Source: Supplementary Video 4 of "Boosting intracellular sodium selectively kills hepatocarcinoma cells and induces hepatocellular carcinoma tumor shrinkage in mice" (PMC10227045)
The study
The authors study sodium balance in liver cancer cells. They use monensin, an ionophore that can carry Na+ across the cell membrane along its concentration gradient, and compare cells in media with and without sodium.

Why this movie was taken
It is one of a set of live recordings of C1C7 (Hepa1c1c7) mouse hepatoma cells, with or without monensin and with or without sodium. Here the cells are given 10 µM monensin in a custom DMEM with no sodium, choline replacing it. A single panel overlays brightfield with two dyes: ION NaTRIUM Green-AM (green, reports intracellular Na+) and TO-PRO-3 (violet, enters and marks the nuclei of dead cells). Widefield imaging, 20x objective, 37 °C. The methods give recording every 30 min within a 20 h incubation; the file has 7 frames with no printed clock, so the times of these frames are not certain. Scale bar 50 µm.

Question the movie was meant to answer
Without sodium in the medium, what happens over time to the sodium signal, the dead-cell signal and the appearance of monensin-treated cells?

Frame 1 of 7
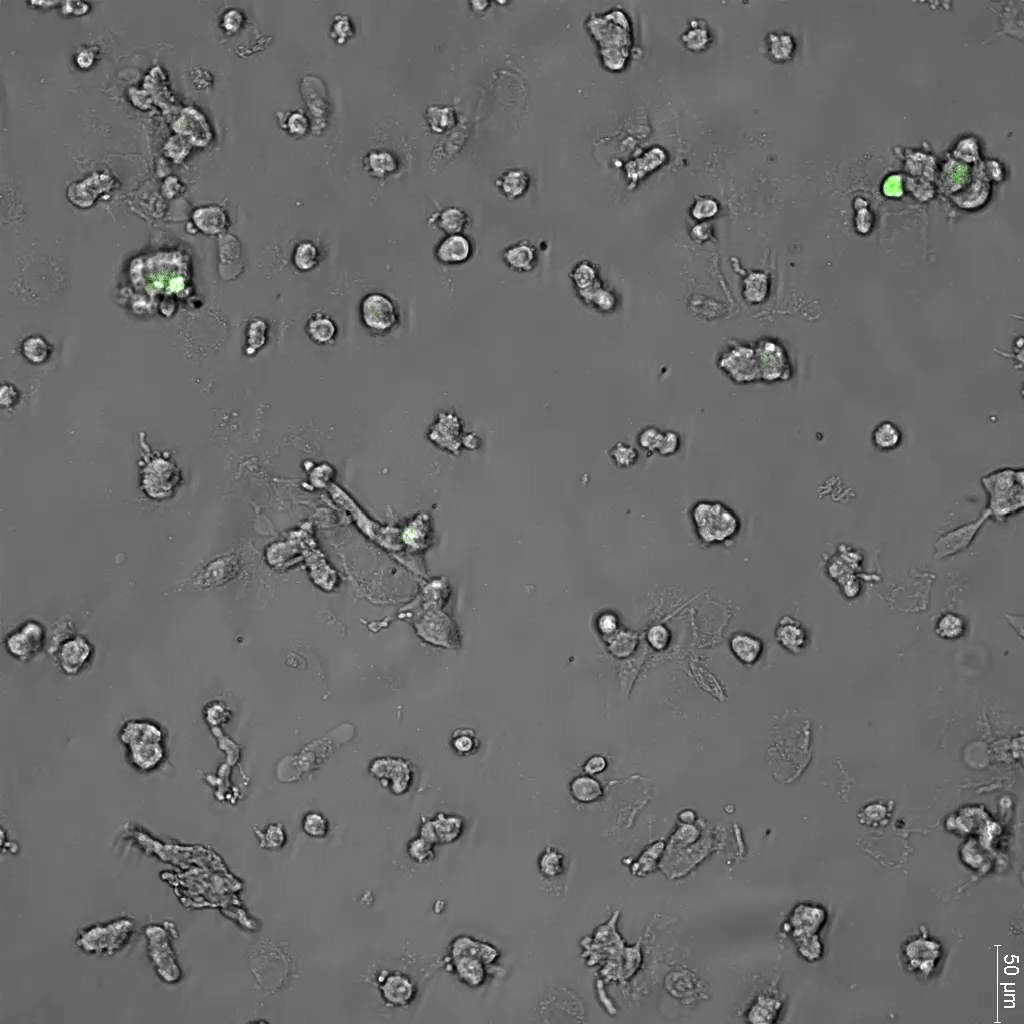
These mouse hepatoma cells normally hold cytosolic Na+ far below the level outside: the Na+/K+-ATPase pumps it out, and the inward gradient powers proton export, Ca2+ extrusion and nutrient uptake. Monensin exchanges Na+ for H+ across membranes, so in ordinary medium it loads cells with Na+. Here choline replaces external Na+, so the gradient points outward and monensin should instead let Na+ leave, probably in exchange for protons that acidify the cytosol. The test is whether the drug still harms cells when it cannot flood them with Na+.

Most cells already report little Na+: ION NaTRIUM Green is near background except in a few cells, mainly within clumps plus one small, intensely bright rounded body. Those may retain Na+, but uneven dye loading or thickness could also explain them. No TO-PRO-3-marked nuclei are evident, so membranes appear largely intact to this dye. The population is nonetheless not relaxed: many cells are rounded, knobbly or blebbed, some trailing retraction-like processes, while a minority remain thin and spread. That suggests weakened adhesion or cortical contraction, perhaps from the Na+-free medium, early monensin action or handling; one frame cannot separate these.

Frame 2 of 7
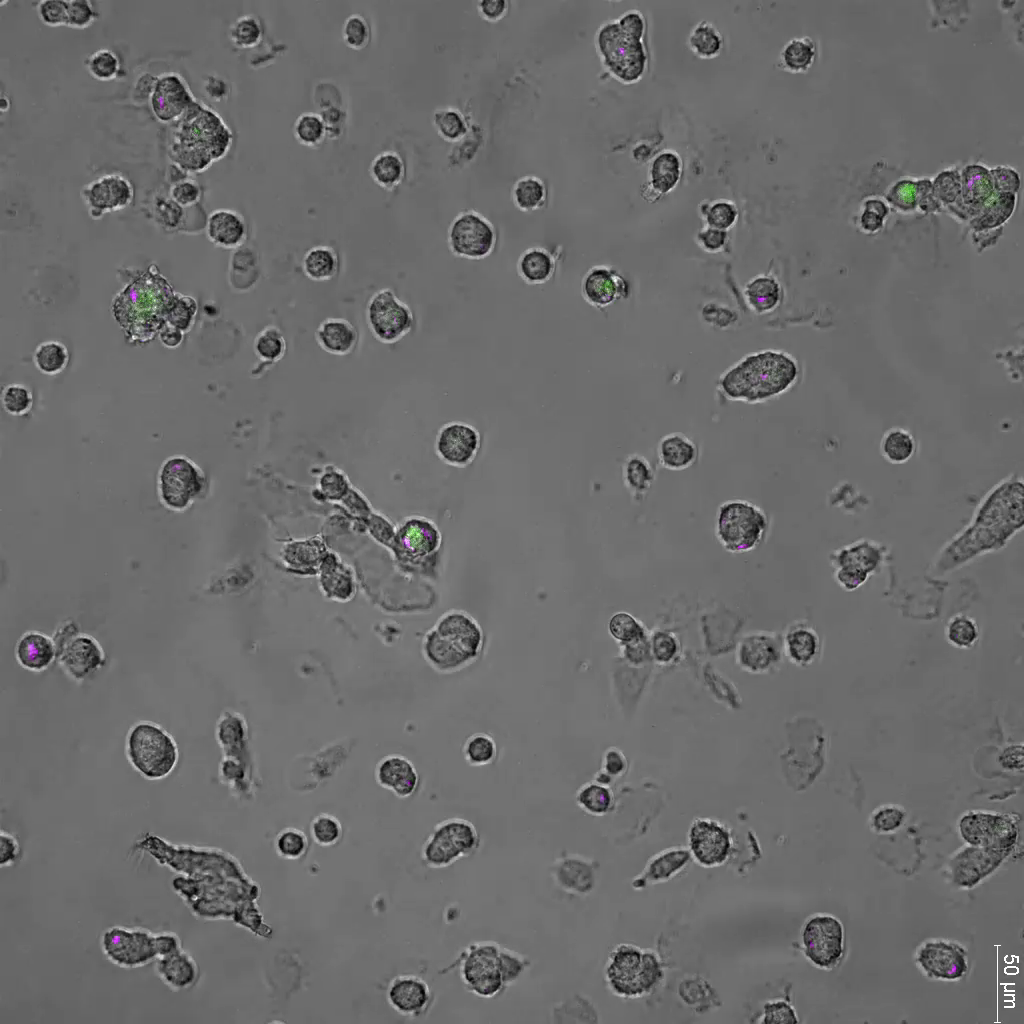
The cells have pulled in their blebs and processes and rounded into smooth bodies, while clumps have compacted until individual outlines are hard to separate. A focus change alters their apparent texture, but the outlines themselves have changed. Part of the earlier blebbing was therefore reversible, perhaps as the cortex and cell volume adjusted to the new medium. This is not a return to spreading: most cells remain rounded and a few flat ones persist.

ION NaTRIUM Green shows no population-wide Na+ rise, and its total over the field hardly changes. The brightest earlier sources have lower peaks, but a compacted doublet, a small clump cell and the round cell of the central cluster have all gained signal. These opposite changes do not show net Na+ leaving through monensin; cell compaction and the focus change could produce both.

TO-PRO-3 now appears in a minority of cells, mostly as small, off-centre patches rather than filled nuclei. Some membranes may be starting to fail, but uptake into vesicles or bound DNA debris could look similar, and the new focal plane may have helped reveal them, so these cells cannot yet all be counted as dead.

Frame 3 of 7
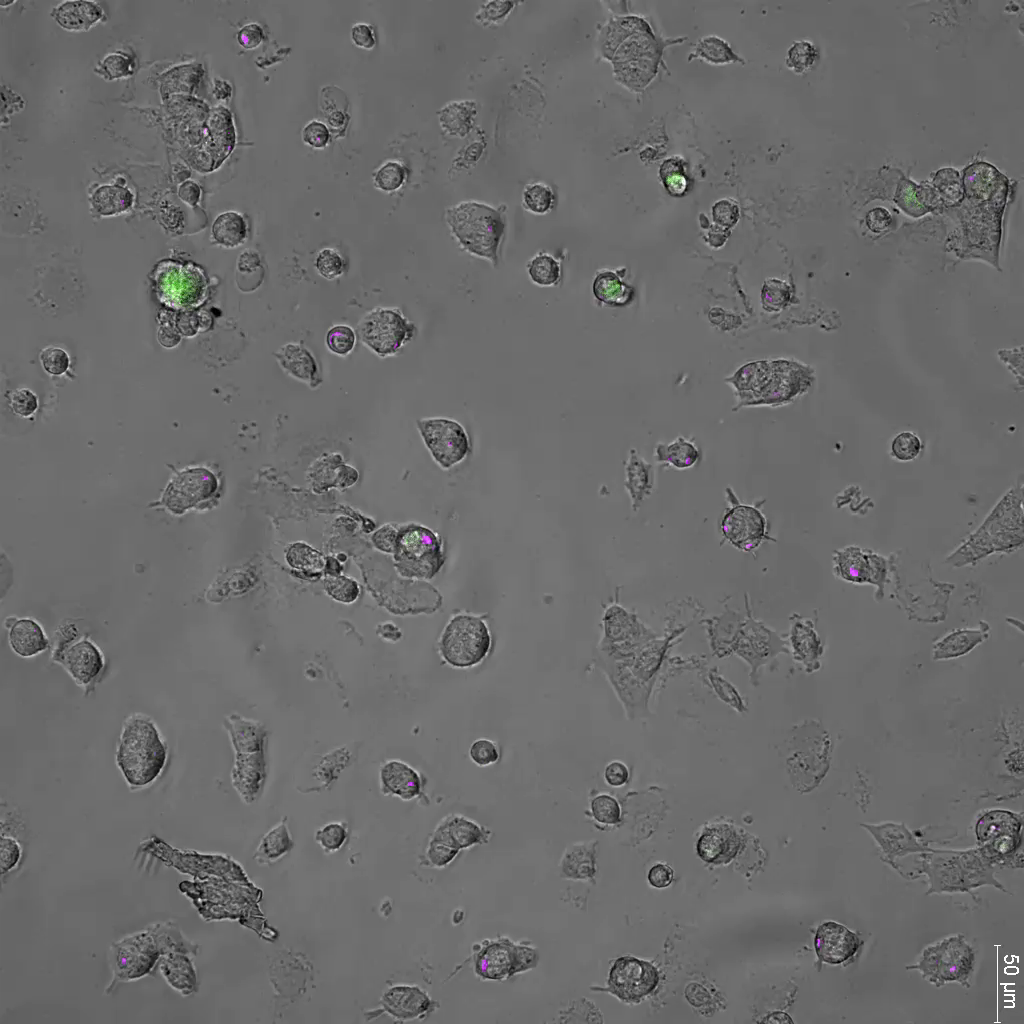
Many cells are re-attaching and spreading, which takes active actin assembly, adhesion and energy, so monensin without external Na+ has not disabled them. Bodies that were smooth and round are now tapered or polygonal with short spikes, and several clumps have flattened into thin sheets with pointed edges. Other cells stay round, so recovery is uneven.

TO-PRO-3 still appears as small off-centre spots, about 35 against 28 before, including in cells that are spreading. The spots turn over: only about half lie where one lay before, and a round cell at the left edge that carried one of the largest patches has lost it while keeping its outline. This weakens my earlier suggestion of failing membranes: these spots are more likely dye in vesicles or on debris than dead nuclei. One small, smooth round cell has a crescent of dye, a better but unproven candidate for dying.

ION NaTRIUM Green stays near background in most cells. It brightens strongly in one clump that has rounded up and in a small compact cell, but falls in the right-hand cluster and the central round cell. With little Na+ outside to enter, thickness, concentrated dye or autofluorescence in stressed cells probably explains much of the brightening, though retained Na+ is possible.

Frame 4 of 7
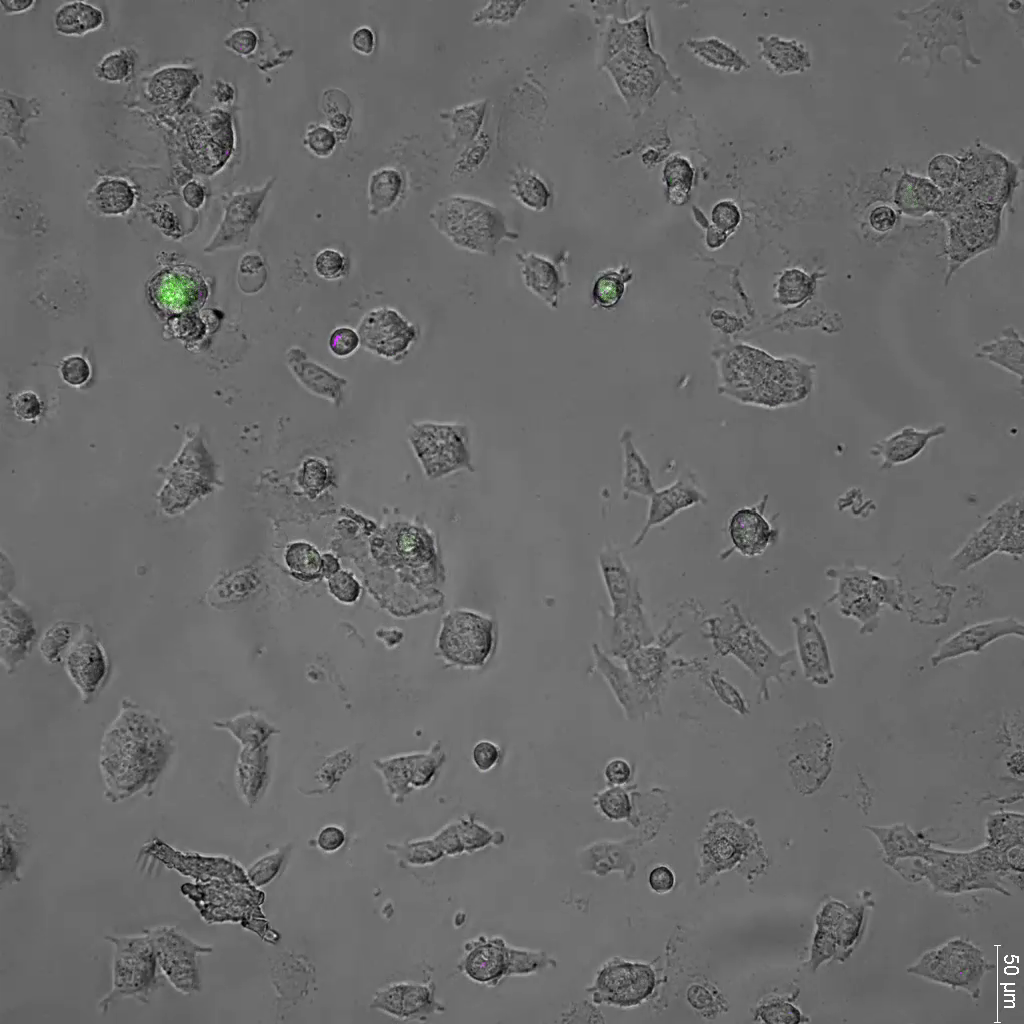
The spreading that began earlier has become the main response: many cells now rebuild adhesions and push out actin-supported processes. A round cell beside the bright clump has become a spindle, others have become flat polygons, and clumps have loosened into thin sheets. These cells probably still make enough ATP and hold workable volume and pH, despite 10 µM monensin. Without external Na+, the drug has not prevented recovery, though a minority stay round.

Most small TO-PRO-3 spots have faded or vanished, including in cells that have since spread. Dead nuclei would be expected to keep the dye, so this further supports vesicles or debris, although focus could contribute. The small round cell keeps its crescent and does not spread, so it remains the best candidate for dying.

ION NaTRIUM Green falls in the right-hand cluster as it flattens, but also almost vanishes from a small rounded pair that has not spread. It persists mainly in the rounded clump and one small cell. Thickness can explain the first change but not the second, where dye loss, Na+ loss or small movements in depth are needed; nothing suggests widespread Na+ loading.

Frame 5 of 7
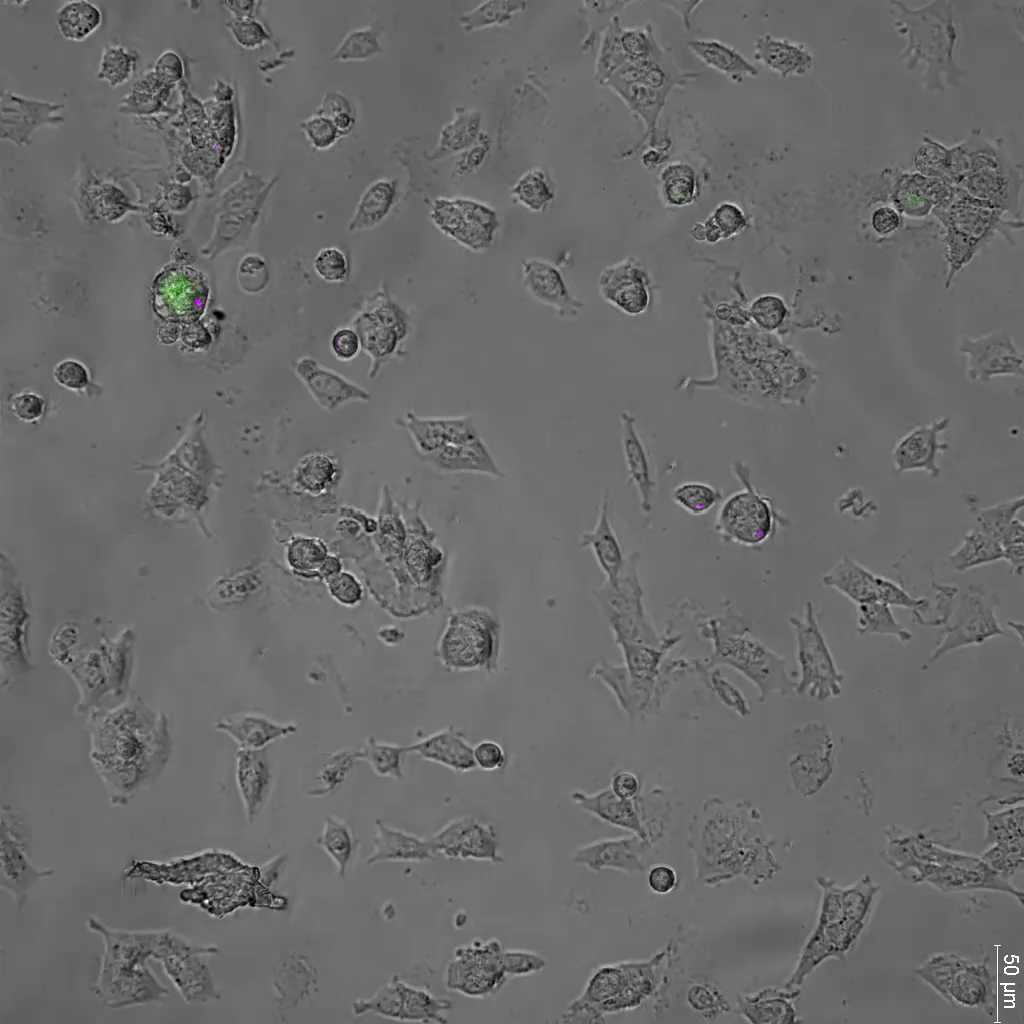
The cells are moving from re-attachment to building a shape: they elongate, extend processes and touch neighbours, which requires sustained actin turnover and adhesion. A small round cell in the lower left flattens into a pointed body, a compact pair separates into two cells joined by a thin process, and a large clump sends out a long arm. Monensin without external Na+ therefore still leaves most cells able to fuel this work. It is not uniform: some remain round, and one flat, angular cell has pulled in to a compact tapered body.

ION NaTRIUM Green disappears from two compact cells or groups as they spread and dims in the rounded clump, but strengthens slightly in one cell of the right-hand cluster. Thinning or dye loss could explain the losses as well as Na+ leaving; nothing suggests population-wide Na+ loading.

TO-PRO-3 marks only a few small edge spots. One on the bright clump has brightened, and a new one lies on the cell that pulled in, so retraction and dye uptake coincide there. The crescent in the small round cell has faded, weakening my case that it was dying, although that cell still does not spread.

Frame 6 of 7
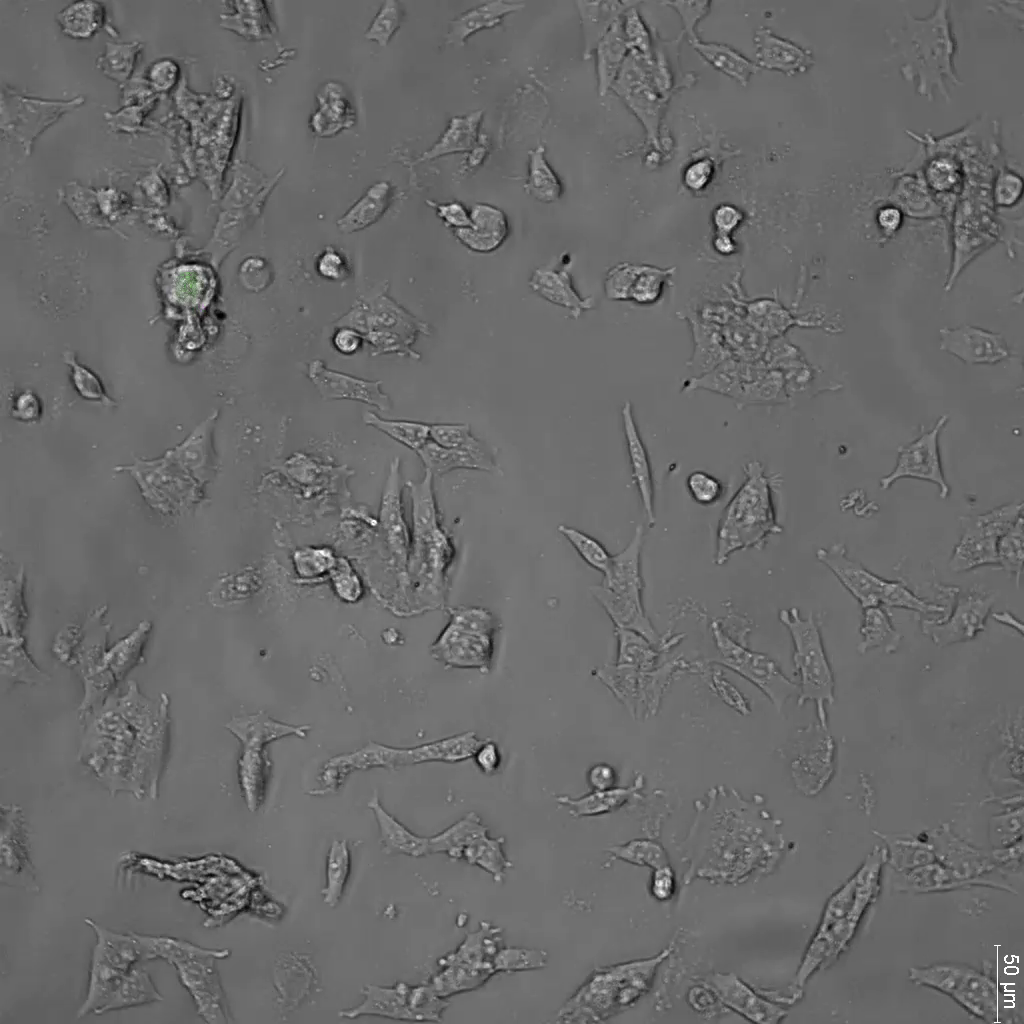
Recovery now reaches cells that had lagged: a round cell with only a stub of a process becomes a two-ended spindle, the round cell with the long arm flattens into a broad polygon, and an isolated round cell spreads into a ragged sheet. Neighbours also join up, with a row of cells that had been linked only by thin processes now forming one continuous strand. Building this much adhesion and cytoskeleton implies working energy supply, despite monensin. It is not one-way: a flat pair has contracted into a rounded cell beside a small compact one, and a tapered cell has rounded. Division, detachment or stress could each explain that.

ION NaTRIUM Green falls by about 70% in the rounded clump, its last clear source, although the clump is still a tight ball, and it disappears from the right-hand cluster. Thinning therefore cannot be the main cause in the clump; Na+ loss, dye loss and the focus shift all remain possible, but no cell shows a rise.

TO-PRO-3 is almost gone, apart from a trace at the clump's edge. The small round cell has lost its crescent, so I no longer have evidence that it was dying.

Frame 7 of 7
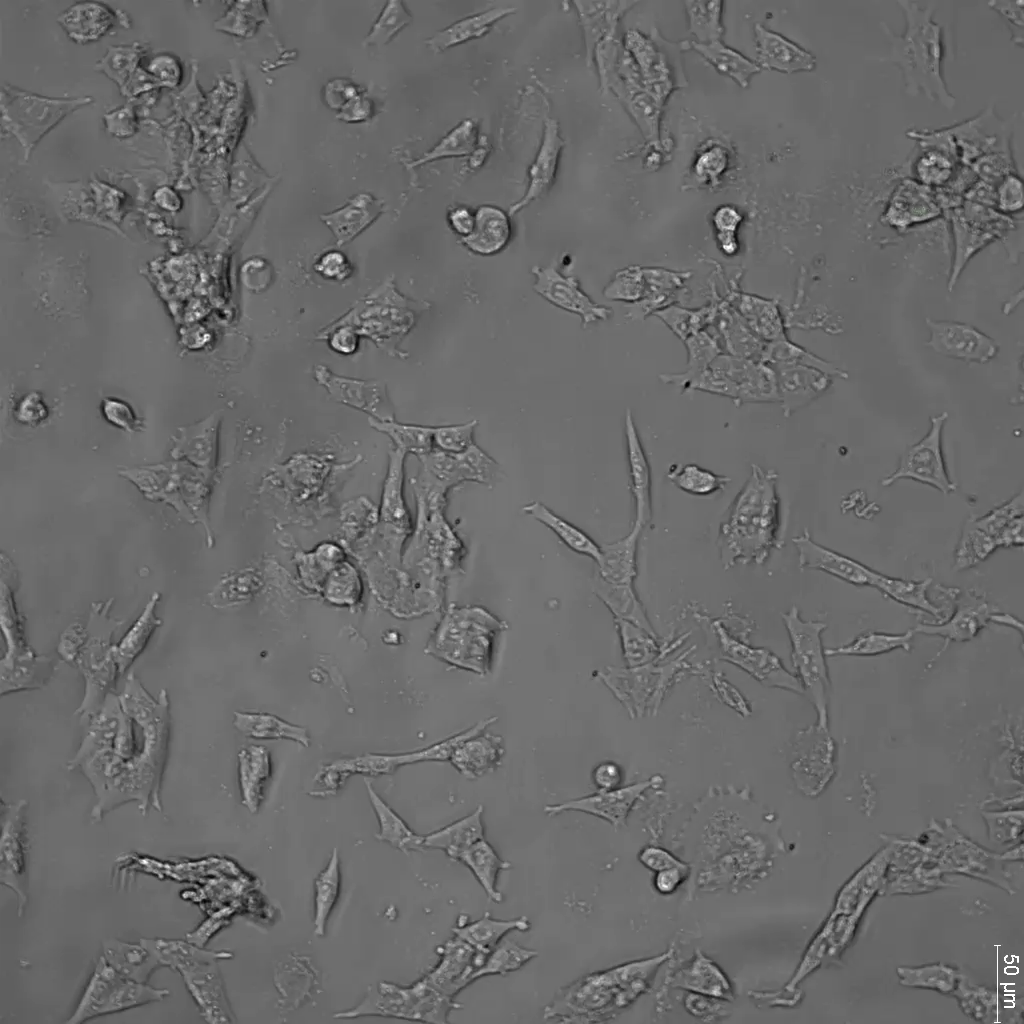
The last compact clump now relaxes and spreads: its tight ball becomes a broad wedge in which individual bodies can be seen, so cells there have loosened their contraction and regained some adhesion. The rest of its ION NaTRIUM Green signal disappears as it opens, but most had gone before, so thinning is at best part of the cause. A faint trace is visible again in one cell of the right-hand cluster, which suggests that focus helped hide it. Absence of signal therefore does not measure how low Na+ is.

Elsewhere, the round cell at the end of a strand flattens into it, an isolated round cell grows short processes at both ends, and a spindle now bridges neighbours on the right. A few cells stay round, and one tapered cell shortens. No TO-PRO-3-marked nuclei remain evident, so the earlier spots did not lead to lasting, widespread death.

Over this recording, monensin without external Na+ caused neither visible Na+ loading nor general collapse. The companion with monensin and Na+ shows far more of both dyes, consistent with a Na+-dependent action, but its cells also spread. Spreading alone therefore does not show protection.

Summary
Hepatoma cells normally pump Na+ out, and the inward gradient that results drives proton export and nutrient uptake. Monensin exchanges Na+ for H+, but with choline replacing external Na+ it should favour Na+ loss, probably with some cytosolic acidification.

Times are uncertain, so I give frame numbers; 30 min spacing would make the whole series about 3 h, but the frames may span more of the 20 h. In frame 1 most cells were rounded and knobbly or blebbed. By frame 2 blebs and processes had withdrawn and clumps had compacted. Re-attachment began by frame 3 and dominated in frame 4. In frames 5–7 cells elongated, joined neighbours and formed strands and sheets, which implies a working energy supply and actin cytoskeleton. Some stayed round and a few retracted.

ION NaTRIUM Green stayed near background in most cells, rose and fell in a few, and persisted longest in one compact clump; by frame 7 only a faint trace remained, in another cluster. About 28 TO-PRO-3 spots appeared in frame 2 and 35 in frame 3, but only 12 remained in frame 4 and one in frame 6.

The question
Without external Na+, monensin-treated cells show no population-wide rise in Na+ signal, no lasting accumulation of dead nuclei, and a shift from rounded to spread, connected shapes. Frames 1 and 7 show the shape change best; frame 3 shows the transient TO-PRO-3 spots, and frames 4–7 show the last Na+ signal fading.

The companion movies sharpen this. With monensin and Na+, the first frame has about 45 times more area of Na+ signal than here, and TO-PRO-3 reaches about 17 times the peak area and persists. Without Na+ or monensin, Na+ signal is as sparse as here and TO-PRO-3 spots, though fewer, also vanish. These are single fields with uncalibrated displays, so the ratios are only rough. Rounded cells spread in all four conditions, so spreading is not a sign of protection. Na+ signal also fades in the Na+-containing control without the drug, so fading cannot be read as Na+ loss through monensin. Dye loss, bleaching, thickness and focus could all lower it.

The dyes thus fit a Na+-dependent monensin effect. In breast cancer cells, removing Na+ prevented monensin's Na+ rise, ATP fall and loss of viability [PMC11817484]. TO-PRO-3 may still miss dying cells that detach or keep intact membranes, and later death lies outside this recording.

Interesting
1. TO-PRO-3 forms small off-centre spots in cells that later spread without them (frames 3–4). This could mean endocytosed dye, adherent DNA debris or brief membrane damage that was repaired. Small spots also fade in the controls without monensin, so at least some may come from loading or handling, while with monensin and Na+ they are more numerous and last in spread cells. I am fairly sure most are not dead nuclei, but unsure which alternative holds. Confocal imaging with a nuclear stain, an endosome marker and a second impermeant dye would help.

2. The brightest Na+ signal sits in a compact clump and loses about 70% between frames 5 and 6, while the clump is still a ball; only the remainder goes as it opens in frame 7. Thickness or concentrated dye may explain why it was bright, but not most of its fading, which coincides with a focus shift. Dye loss or late Na+ efflux, perhaps where monensin penetrates poorly, are alternatives. I am unsure which dominates. A co-loaded volume dye, calibration, focus stacks and an unloaded control would separate these.

3. A few thin, flat bodies hardly change while neighbours remodel around them, such as the oval one below the left-centre cluster, present from frame 1. They could be quiescent cells or dead remnants that TO-PRO-3 does not mark. I am unsure; calcein, a mitochondrial potential dye and a permeant DNA stain would tell, and would show whether TO-PRO-3 undercounts death.

